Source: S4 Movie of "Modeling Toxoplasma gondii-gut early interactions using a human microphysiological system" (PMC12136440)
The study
The authors examine how the cyst stage (bradyzoite) of the parasite Toxoplasma gondii interacts with the intestine, using orally infected mice, human cell cultures and lumen-shaped human intestinal devices.

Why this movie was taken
The devices are lined with Caco-2 cells (a human colorectal adenocarcinoma line), so these cells were first tested as flat cultures, alongside other human cell lines filmed separately. Here Caco-2 cells were given ME49 mCherry bradyzoites (type II strain) taken from mouse brain cysts and treated with pepsin for 30 min. Single panel: grey is the transmitted-light view of the culture; red is mCherry, carried by the parasites. Imaged in an Incucyte live-cell incubator. The printed clock runs from 0d 0h 0m to 6d 18h 0m over 29 frames (about 6 h apart if evenly spaced). Scale bar 200 µm; field 0.88 x 0.65 mm.

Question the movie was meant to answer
What happens to the parasite signal in a Caco-2 culture over the days after adding pepsin-treated bradyzoites, and when, where and how much does it change?

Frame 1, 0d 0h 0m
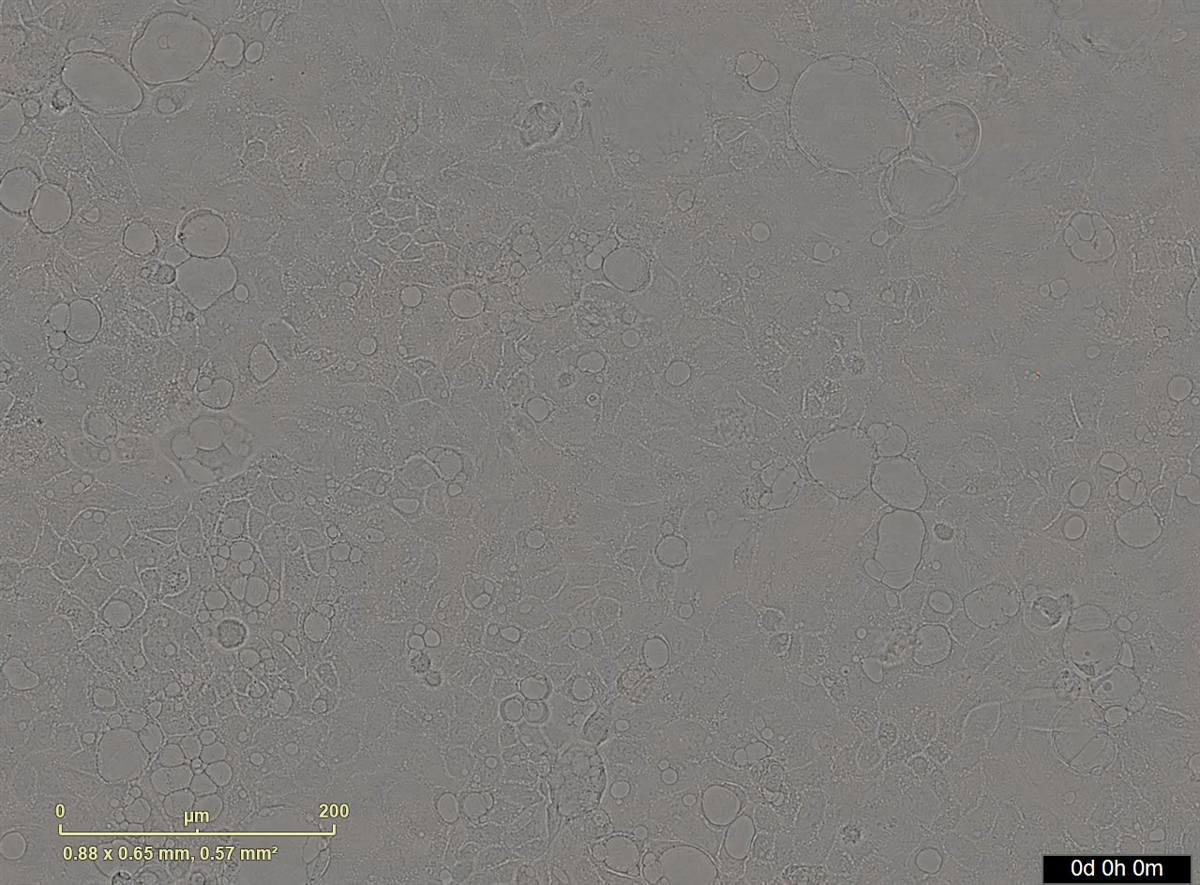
The host here is a confluent sheet of Caco-2 cells, gut-tumour cells that can polarise, seal to one another with tight junctions and pump fluid, much like absorptive epithelium. The sheet looks intact, with fine polygonal cell borders in many places. Smooth, round, clear compartments, from about ten to nearly 90 µm across, lie among the cells. They are probably fluid-filled vacuoles, lumens or small domes made by the epithelium itself, since they are already present at time zero and carry no mCherry.

The other partner is the bradyzoite, the slow-growing stage kept inside tissue cysts. Pepsin mimics the stomach by digesting the cyst wall and freeing the parasites. From other work, a freed bradyzoite can invade a host cell, settle in a parasitophorous vacuole, convert to the fast-dividing tachyzoite, multiply by repeated division into two, and burst out to infect neighbours. Because mCherry marks the parasites, it should report where they are and roughly how many, but it does not by itself show stage.

At present parasite load is minimal: one mCherry speck a few micrometres across, about the size of one or a few parasites, lies over a flat part of the sheet. Whether it is inside a cell or alive cannot be told yet, and dimmer parasites could be missed.

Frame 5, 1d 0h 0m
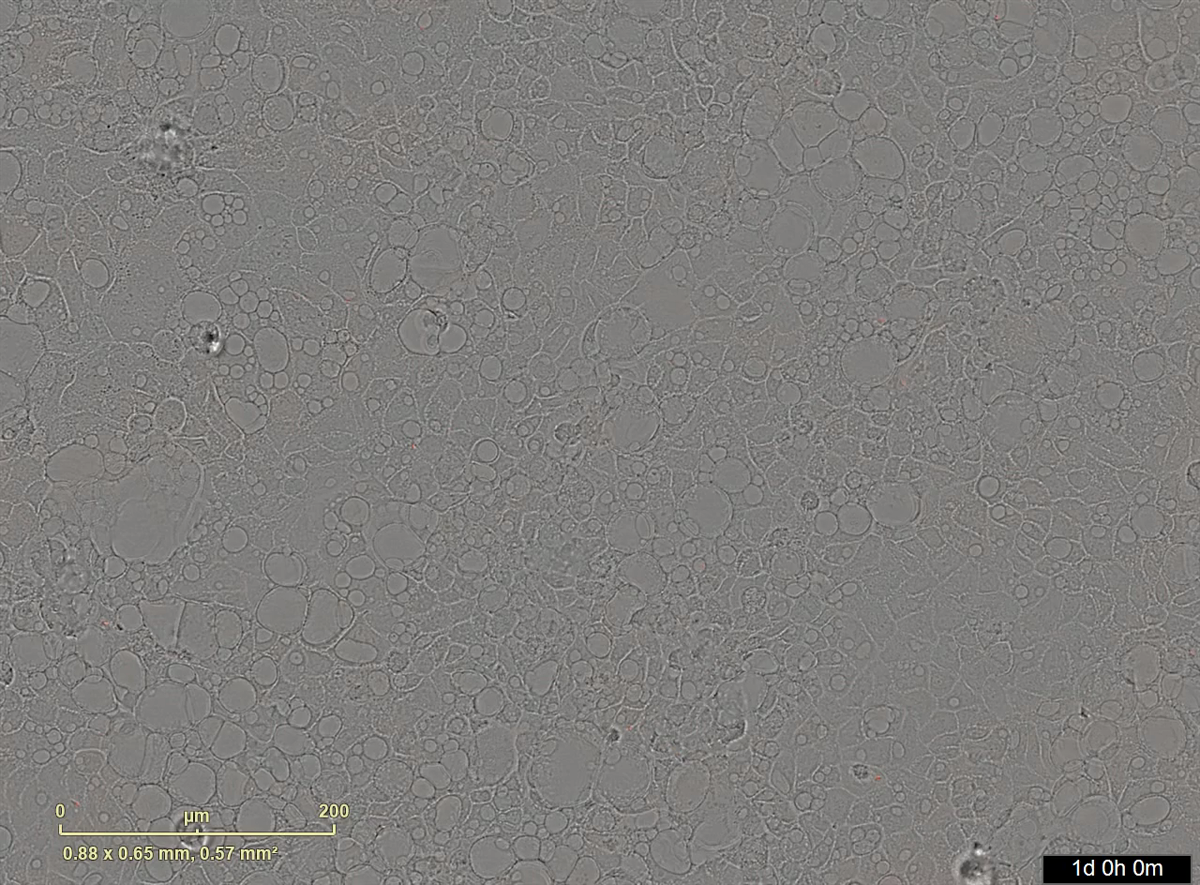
The parasites have not yet expanded visibly during the first day, but some appear to have settled. A handful of faint mCherry specks, each only a few micrometres across, lie scattered over the sheet. Most come and go, yet at least two, one at the upper edge and one among the clear compartments below it, keep the same relative position from 0d 18h to 1d and were probably there from 0d 6h–12h. Staying put while the sheet remodels suits parasites lodged in or on cells better than drifting debris. Neither has clearly gained signal. From other work, freed bradyzoites need time to invade and convert before rapid division, so this could be a lag; a parasite that was attached but dead would look similar.

The Caco-2 cells are the more active partner. They stay confluent, with polygonal borders now visible over more of the field, while their clear compartments become more numerous and widespread. Individual compartments are replaced or reshaped within hours, which suits fluid being pumped in and released, probably as the epithelium polarises. A few rounded, refractile bodies may be dying cells being shed, but no parasite signal marks them and no holes open in the sheet.

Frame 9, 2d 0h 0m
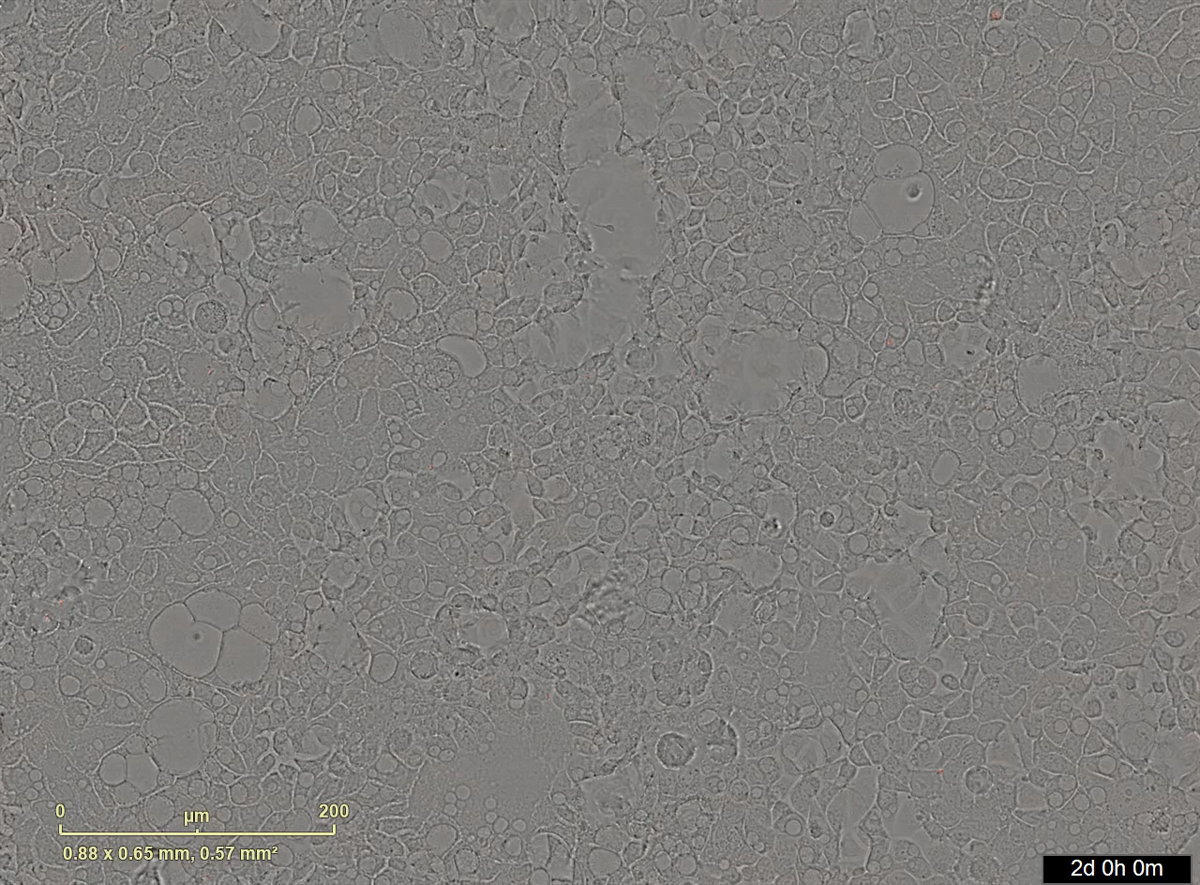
A few parasites have probably begun to multiply during the second day, although the total load is still tiny. The speck that keeps its place at the upper edge gains three- to fourfold in mCherry between 1d and 2d and becomes a small clump about 7 µm across within the outline of one Caco-2 cell. The persistent speck among the clear compartments also more than doubles its signal, from one point to a little group. A third, near the lower edge, stays a single point of nearly unchanged brightness where cells meet, so a general change in focus or display does not explain the others' gain. First divisions in two infected cells fit best; mCherry cannot show whether they have converted to tachyzoites.

The epithelium changes more conspicuously. Caco-2 borders become sharper over the day, probably as cells pack tighter and thicken, while small round compartments thin out in places. Larger, ragged-edged smooth areas then appear, one clearly by 1d 18h and many by 2d. They may be merged or collapsed domes, or gaps where cells have pulled apart; transmitted light cannot settle which. The left-hand one is reshaped within six hours, so the sheet is still remodelling. These areas carry no mCherry cluster, so parasite-driven lysis is not supported.

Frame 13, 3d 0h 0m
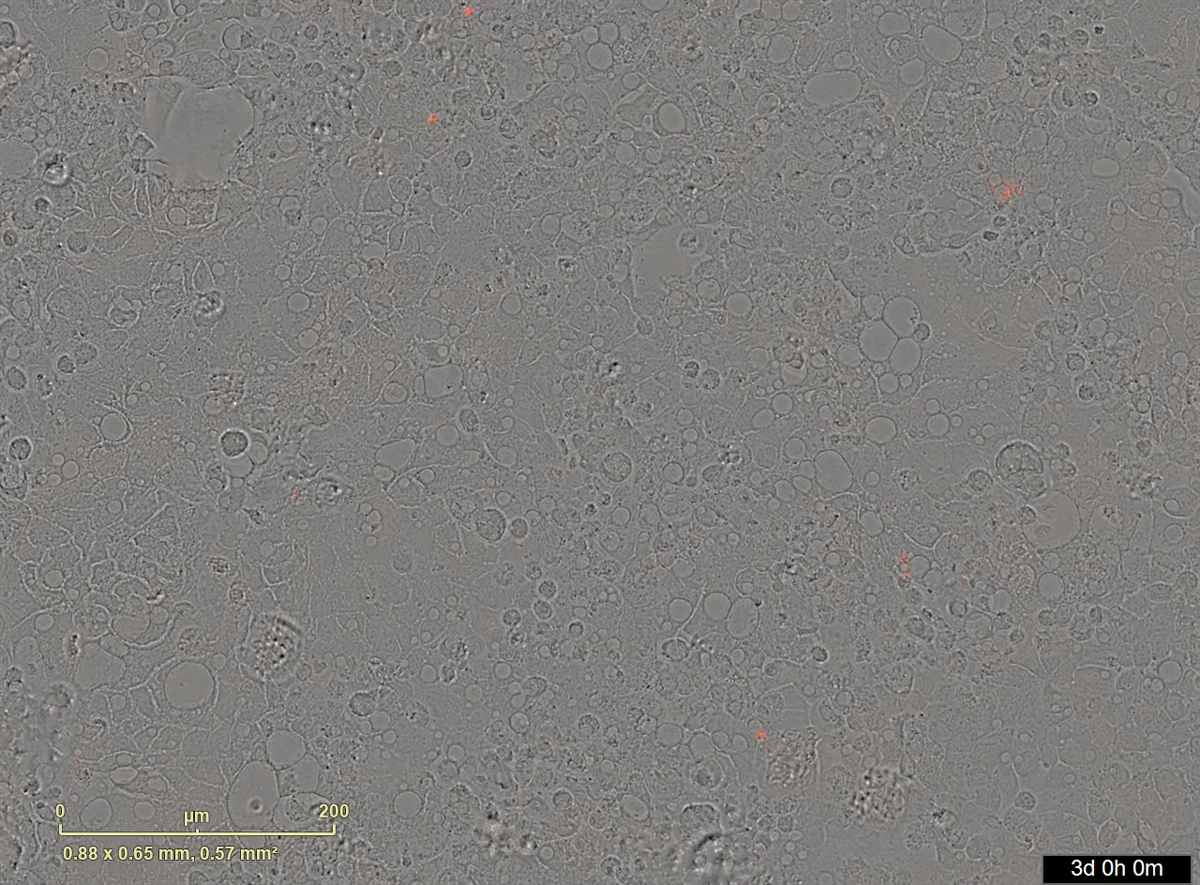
At least two parasites have now established and are multiplying, continuing the small gains of the second day. The clump at the upper edge increases its mCherry about sixfold between 2d and 3d and, by day three, is a radiating cluster of points about 25 µm across. That suits a dividing vacuole, or one whose daughters are spreading within or out of the host cell, probably after conversion to tachyzoite; mCherry cannot show stage. The persistent speck beside the clear compartments becomes a row of points about 15 µm long, and another compact speck reaches about 7 µm by 3d. The single point near the lower edge is still unchanged at 2d 18h, so not every parasite divides. Two foci near the upper edge lie in sheet brought into view by a field shift after 2d 18h, so they are not secure new infections.

The Caco-2 sheet closes or covers most of the ragged smooth areas by 2d 18h, while cell borders fade. Rounded, granular bodies accumulate, probably shed or dying cells. Most carry no mCherry, so general epithelial turnover or stress explains them better than parasite lysis.

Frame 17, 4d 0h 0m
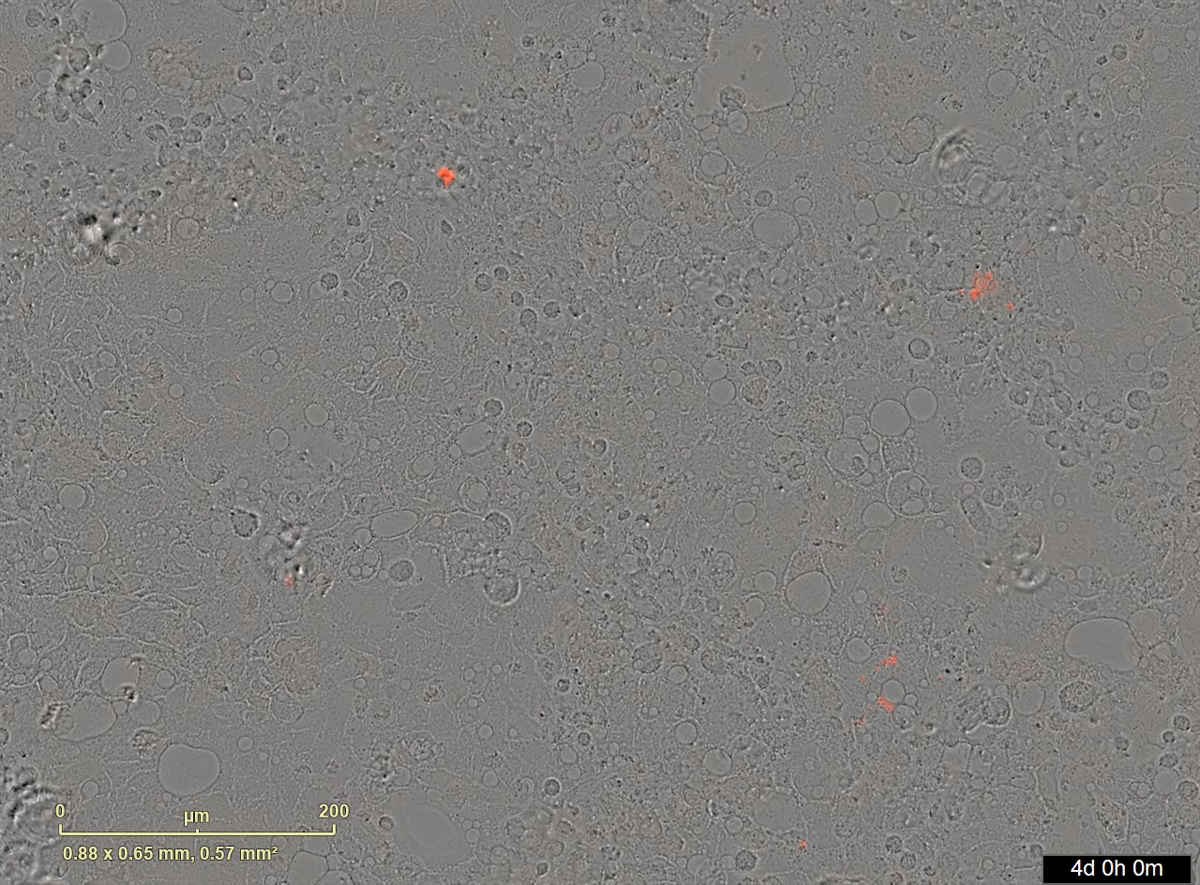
Parasite growth is gaining pace, but only at a few foci. The compact focus in the upper part of the sheet doubles in width, from about 7 to 14 µm, and its mCherry rises about fivefold between 3d and 4d while it stays in one spot, as expected of repeated division inside one vacuole. The radiating cluster stays loose until 3d 18h, then by 4d gathers a denser core about 25 µm wide with a new satellite just outside it. The group beside a clear compartment becomes two brighter clumps with scattered specks. The satellites suit parasites moving into adjacent cells. Other specks persist without growing, and one upper focus is lost after 3d 6h, so infections differ in success, perhaps through uneven conversion or shedding of the host cell.

One host cell probably breaks open. A rounded Caco-2 cell above the lower group carries mCherry from 3d 6h to 3d 18h; by 4d its outline is gone and the signal remains as scattered points. Egress or host-cell death would both do this. Elsewhere the sheet keeps remodelling its smooth areas and accumulating rounded bodies, nearly all without mCherry, and no cleared zone surrounds any focus.

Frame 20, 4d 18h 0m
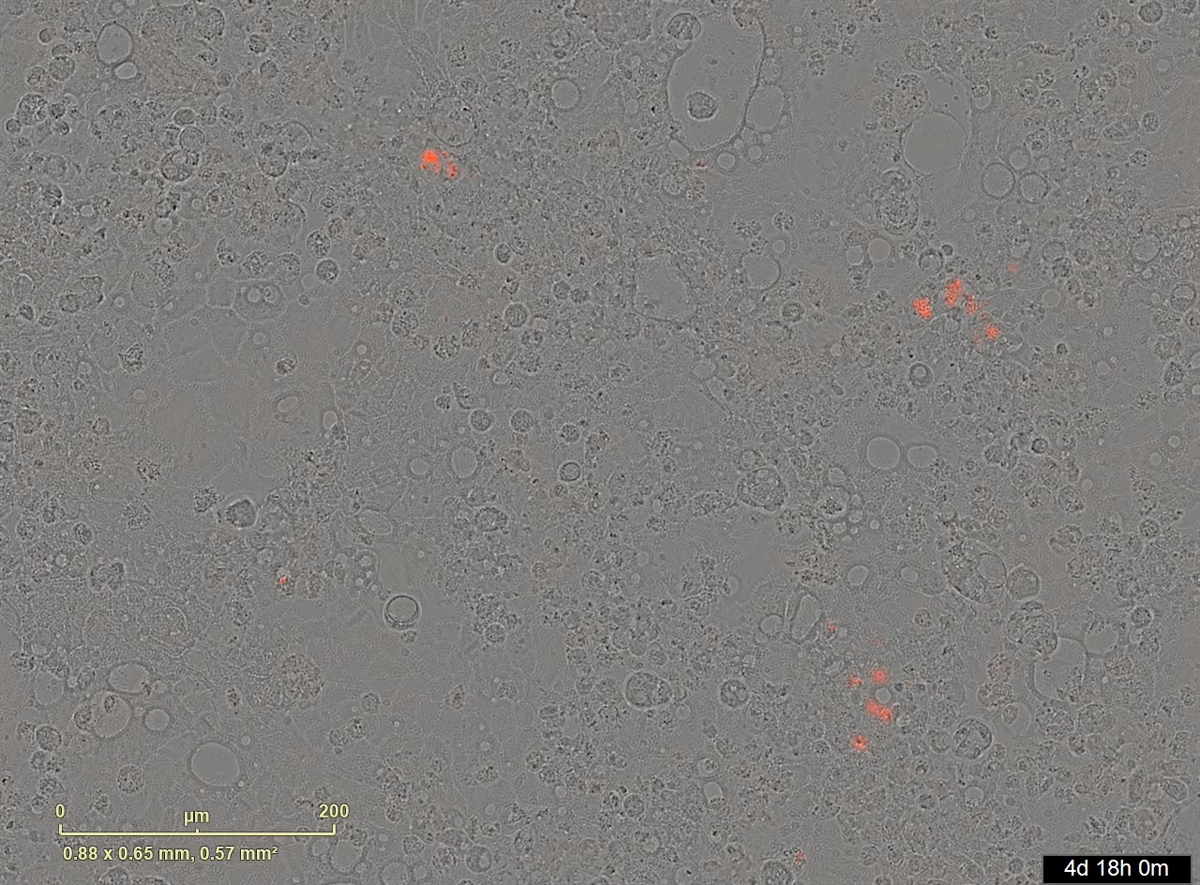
The parasites are now growing as families of neighbouring clumps, which suits daughters that have settled in adjacent host cells and are dividing there. Over 18 h the compact upper focus turns granular and broadens, then by 4d 12h shows a smaller clump beside the main one. The loose radiating focus resolves into about four clumps across roughly 65 µm, and the group beside the clear compartment now has several clumps spread over nearly 90 µm. Many are 10–15 µm, speckled and rosette-like, as expected of vacuoles packed with parasites. Several satellites persist and brighten in place, which favours infection over drifting debris, though egress itself is still unseen. The isolated specks stay small, so the increase remains local.

The Caco-2 sheet deteriorates across the whole field: rounded, granular bodies become much more conspicuous between 4d 6h and 4d 12h, although a focus change may exaggerate that jump. Nearly all lack mCherry, even far from the foci, so overgrowth, shedding or culture stress explains them better than parasite lysis.

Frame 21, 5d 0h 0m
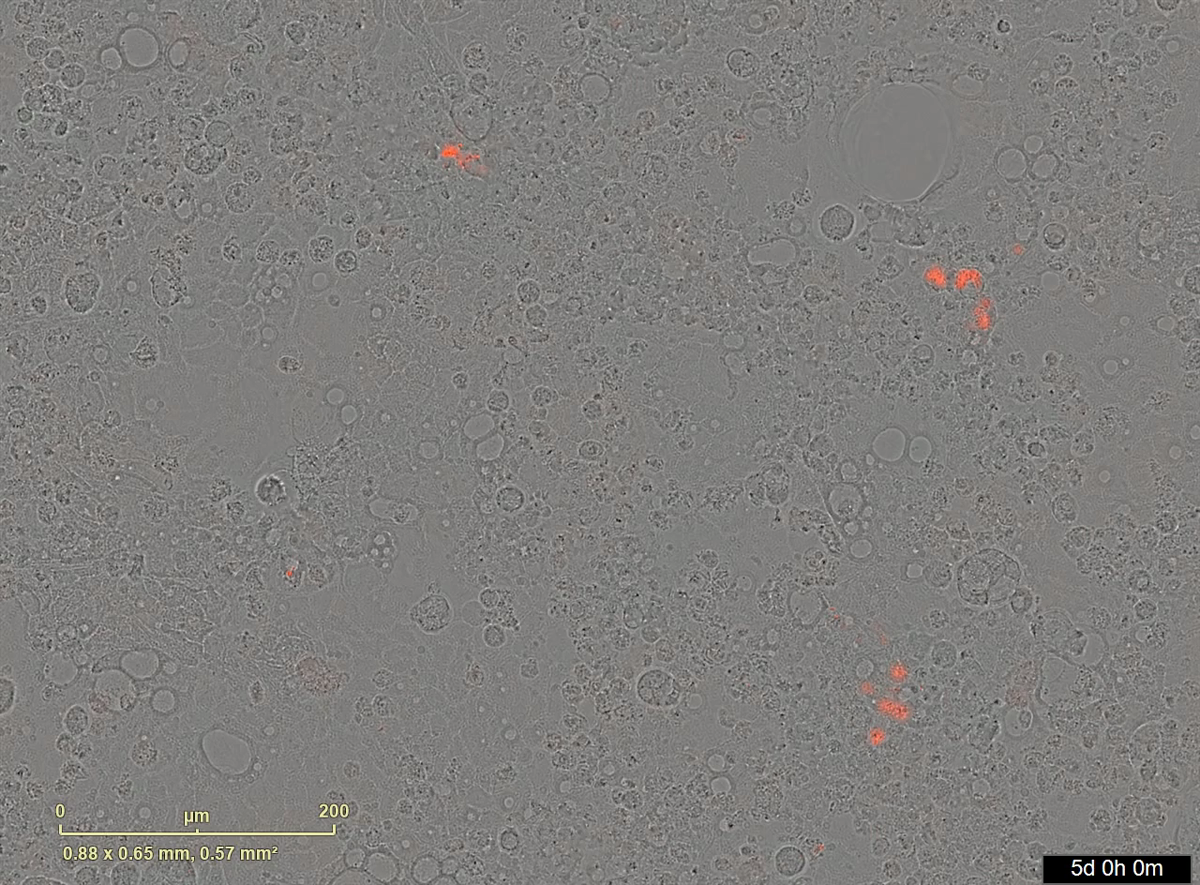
The parasites continue to fill host cells within the existing foci, with no new focus taking hold in these six hours. In the right-hand family, the clumps become larger and brighter and now read as three main bodies. One forms an arch inside the outline of a rounded cell, probably parasites packed around its nucleus or a vacuole. Merging of adjacent clumps, or a shift in the cells holding them, could also contribute.

The upper focus behaves differently: its main clump flattens and the smaller one draws out into a ragged trail, perhaps a vacuole loosening or releasing daughters. The lower family keeps its arrangement, with faint short streaks just above it that could be individual parasites. The isolated specks remain small.

The Caco-2 cells still remodel independently: a smooth compartment near the right-hand family widens from about 50 to over 80 µm, probably by filling or fusion, while the ragged one beside it disappears. Unlabelled rounded bodies stay widespread, and no cleared zone surrounds the parasites.

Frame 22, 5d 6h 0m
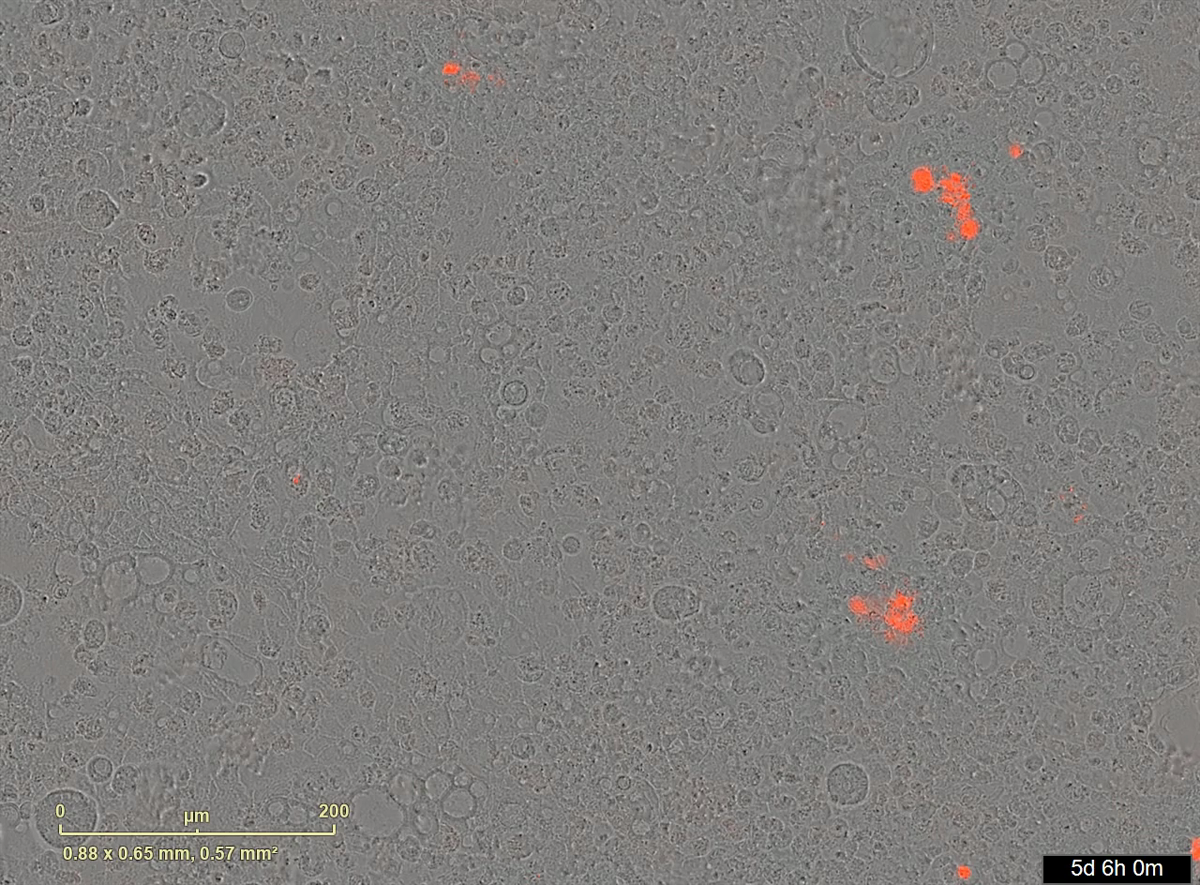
The parasites make one of their largest gains so far, still mainly within established families. Allowing for a roughly 70 µm field shift, the right-hand family stays in place but brightens: one clump rounds into a dense body about 15 µm across, while the other two enlarge until they nearly join. Repeated division in adjacent host cells explains this best, though a focus change may add brightness.

The lower family rearranges rather than simply filling. Its clumps become a coarse, ragged-edged mass with neighbouring clumps and scattered points, which suits parasites leaving vacuoles and invading nearby cells, or infected cells moving. The upper focus gains little. A small satellite above the right-hand family grows to about 10 µm, so not every isolated speck has stalled. Points newly detectable around a granular cell may be recent invasion; the two foci at the lower edge entered with the shift.

The large Caco-2 compartment shrinks to about 60 µm, probably by draining or collapsing. No cleared zone surrounds the parasites.

